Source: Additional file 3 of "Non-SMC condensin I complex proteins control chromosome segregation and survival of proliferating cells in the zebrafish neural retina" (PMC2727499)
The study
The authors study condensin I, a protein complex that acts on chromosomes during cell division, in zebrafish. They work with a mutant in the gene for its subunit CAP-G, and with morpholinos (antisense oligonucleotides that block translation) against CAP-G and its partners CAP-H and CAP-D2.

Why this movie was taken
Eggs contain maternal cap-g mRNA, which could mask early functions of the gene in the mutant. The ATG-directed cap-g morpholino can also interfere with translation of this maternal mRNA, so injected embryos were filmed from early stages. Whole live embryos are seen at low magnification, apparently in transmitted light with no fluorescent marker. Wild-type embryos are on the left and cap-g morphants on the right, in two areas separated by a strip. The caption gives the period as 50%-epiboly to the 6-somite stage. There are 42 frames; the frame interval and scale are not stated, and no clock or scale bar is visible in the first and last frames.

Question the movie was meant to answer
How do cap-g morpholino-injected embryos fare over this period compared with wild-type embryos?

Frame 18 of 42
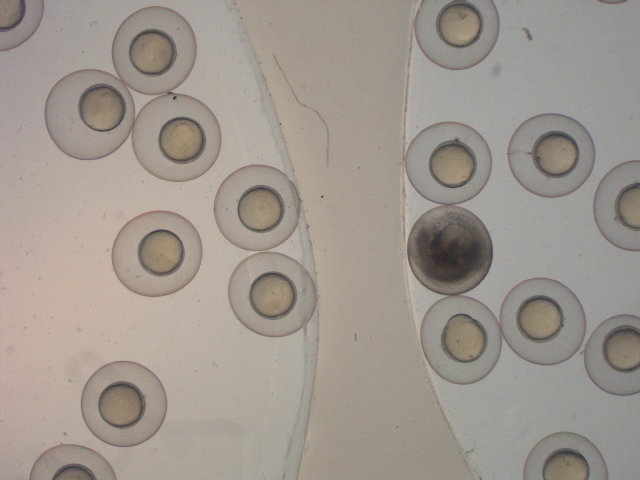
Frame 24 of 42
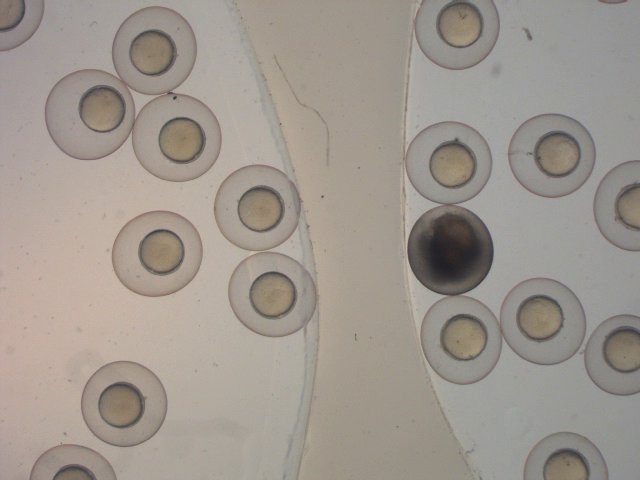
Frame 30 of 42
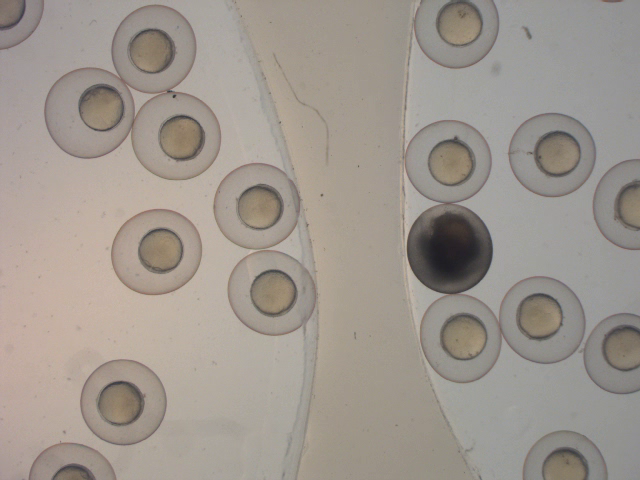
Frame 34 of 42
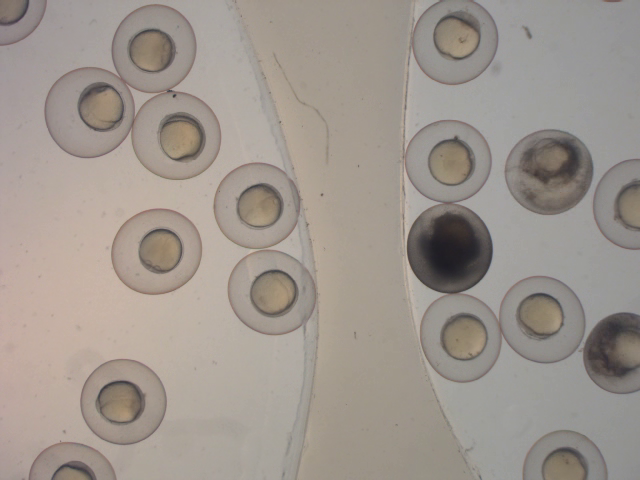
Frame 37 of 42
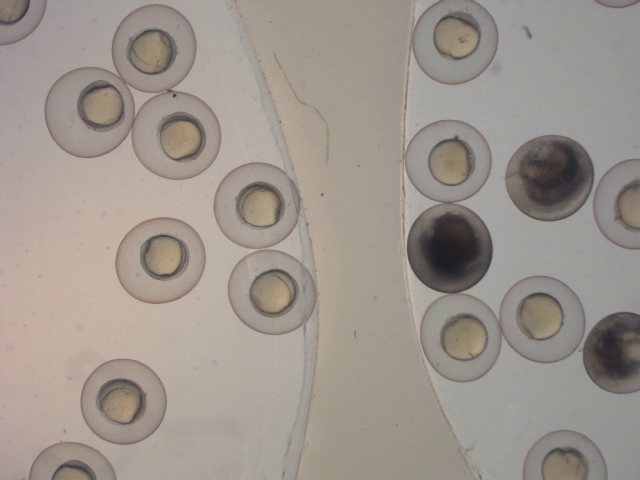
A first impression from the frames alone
Morphant yolk-cell lysis comes in bouts separated by a long quiet interval. Seen: one morphant bursts at about frame 14 and no other until 32. Two then burst within about one frame (32-33). After a second gap, two burst at 41-42 while the lowest morphant becomes clouded. No wild type bursts. Inference: a smooth fall in stored CAP-G in independent embryos would tend to scatter deaths. Bouts could instead mean that particular morphogenetic steps (margin closure, start of axis building, axis thickening) load an already weak tissue, or that dying cells reach a shared threshold. A disturbance of the dish and chance are real alternatives with so few deaths, and the last frame interval may be longer.

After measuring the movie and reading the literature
Fish morphants burst: grouping in time unproven
Five of nine fish embryos lacking a chromosome-packing protein clearly burst in this film and none of nine normal ones did, but five deaths, an overlooked decaying embryo and a disturbed last frame are too little to show that the deaths come in bouts.

Embryos depleted of CAP-G, a condensin I subunit, die by spilling yolk into the chorion. The first reader proposed that these deaths come in bouts. The tests this needs, a second film, stage-matched isolated embryos and a control morpholino, do not exist in this paper's movies, so the biological claim cannot be decided here.

The bursts are real. Five of nine visible morphants rupture: one at frame 14, two at 32-33, two starting at 41. Two more decay or cloud late, two look intact at the end, and none of nine wild types darkens. None of the eight remaining morphants ruptures between 15 and 31.

The grouping is less clean than described. The cut-off embryo at the right edge turns opaque and sheds debris from about 39-40, inside the supposed second gap. The last frame is abnormal: the field shifts, all seven measured wild types change as much as over about two ordinary frames, and long-dead embryos are stirred. The two late bursts had begun by 41, but their near-coincidence at 42 is partly a sampling effect. The largest field shift comes just before the 32-33 pair. Chorions then moved 0.4 px or less relative to the strip, while embryos that moved 8-14 px survived, so a trigger is possible but weakly supported.

Statistics do not settle it. Against evenly scattered deaths the long gap is ordinary (p 0.14-0.27). Against a smoothly rising risk it is borderline (p 0.06 for clear events, 0.014 with uncertain ones, 0.08 if the last interval was long), and it vanishes without the first death (p 0.24). Some joint or alternative tests fall lower (to 0.003), but only with assumed death times and statistics chosen afterwards. Nor does failure to find bouts exclude them: with five events the tests would catch true bouts only 11-31% of the time. The rising risk itself is modest (p=0.038) and disappears if the film is stopped at frame 40.

My reading is scattered individual deaths, rising with age, plus one early outlier. That is inference; the cause of rupture is untested. By interpolated staging the first death is in mid-epiboly, not at margin closure, so the proposed morphogenetic steps are not matched.

The paper already reports yolk-ball rupture between tailbud and 4 somites, with 41/49 morphants dead at 24 hpf and the same phenotype with p53 co-injection. None of the figures I viewed plots death times. Stage-locked yolk bursting is known from betty boop and rab5ab depletion. What is left is a timing pattern too small to claim.

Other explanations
1. Stage-linked mechanical steps (about 12%). For: if frames are evenly spaced from 5.25 h to 12 h (captioned stages; inference), a frame is about 10 min and 32-33 falls near 10.4 h, just after tailbud, as axes become visible in wild types. Against: the first burst falls near 7.4 h, mid-epiboly rather than margin closure; only 1 of 9 died there; clustering is unproven. No tension or closure was measured.
2. Disturbance of dish or stage (about 13%). For: the largest field shift precedes 32-33 by two to three frames, another occurs at 42; 2 of 5 bursts in frames 30-33 has p about 0.07, window chosen afterwards. Against: at frame 30 chorions moved 0.4 px or less relative to the strip; one morphant (14 px at 31) and one wild type (about 8 px at 37) moved far more and survived; no shift accompanies 14; the late bursts had begun before the shift at 42.
3. Spread between touching embryos (about 2%). Against: 2 of 2 embryos touching the first dead one stayed intact for about 27 frames; the 32-33 pair does not touch.
4. Shared cell-death threshold (about 8%). Not testable here. The caption says p53 co-injection gave the same phenotype, data not shown, which speaks only against a p53-dependent route.

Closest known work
Nearest: PMC2727499 (source, opened): same rupture, stage window and death rate. Left over: only individual timing, which is unproven.
PMC2652113 (opened by keyword): betty boop/MAPKAPK2 maternal mutants burst the yolk at 50% epiboly after margin constriction, fully penetrant. Same: stage-locked yolk burst. Differs: one time point, yolk-cell cause, no bouts.
PMC8585776 (opened by keyword): high-dose rab5ab yolk morphants never pass 50% epiboly and burst shortly after (n=36). Differs as above.
PMC2680843 (opened by keyword): after Ogt overexpression 51/129 died soon after gastrulation. Similar time; no burst timing in the passages read.
PMC3287258 (opened by keyword): top2a mutants survive to larvae on maternal supply; no yolk rupture in passages read.
PMC8034978 (opened by keyword): abstract reports cytokinetic bridges torn open in rab25 mutants; a lead for weak epithelium only.
PMC3008747 and PMC8248263 (opened by keyword): no burst timing found.
PMC8465584 (SMC2 in zebrafish liver; listing only).

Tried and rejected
Focus or illumination change as the source of darkening: sharpness and background are stable, frame 42 included. A 3-frame flicker is unrelated to bursts. No repeated or spliced stretch was seen in frame differences, though a time skip before 42 remains possible. The top morphant's large change at 31 is a move or roll, not death. Contagion: touching neighbours survive. The field shift at 42 cannot have started the late bursts, visible at 41. The edge embryo's exact death time could not be fixed because it is cut off.

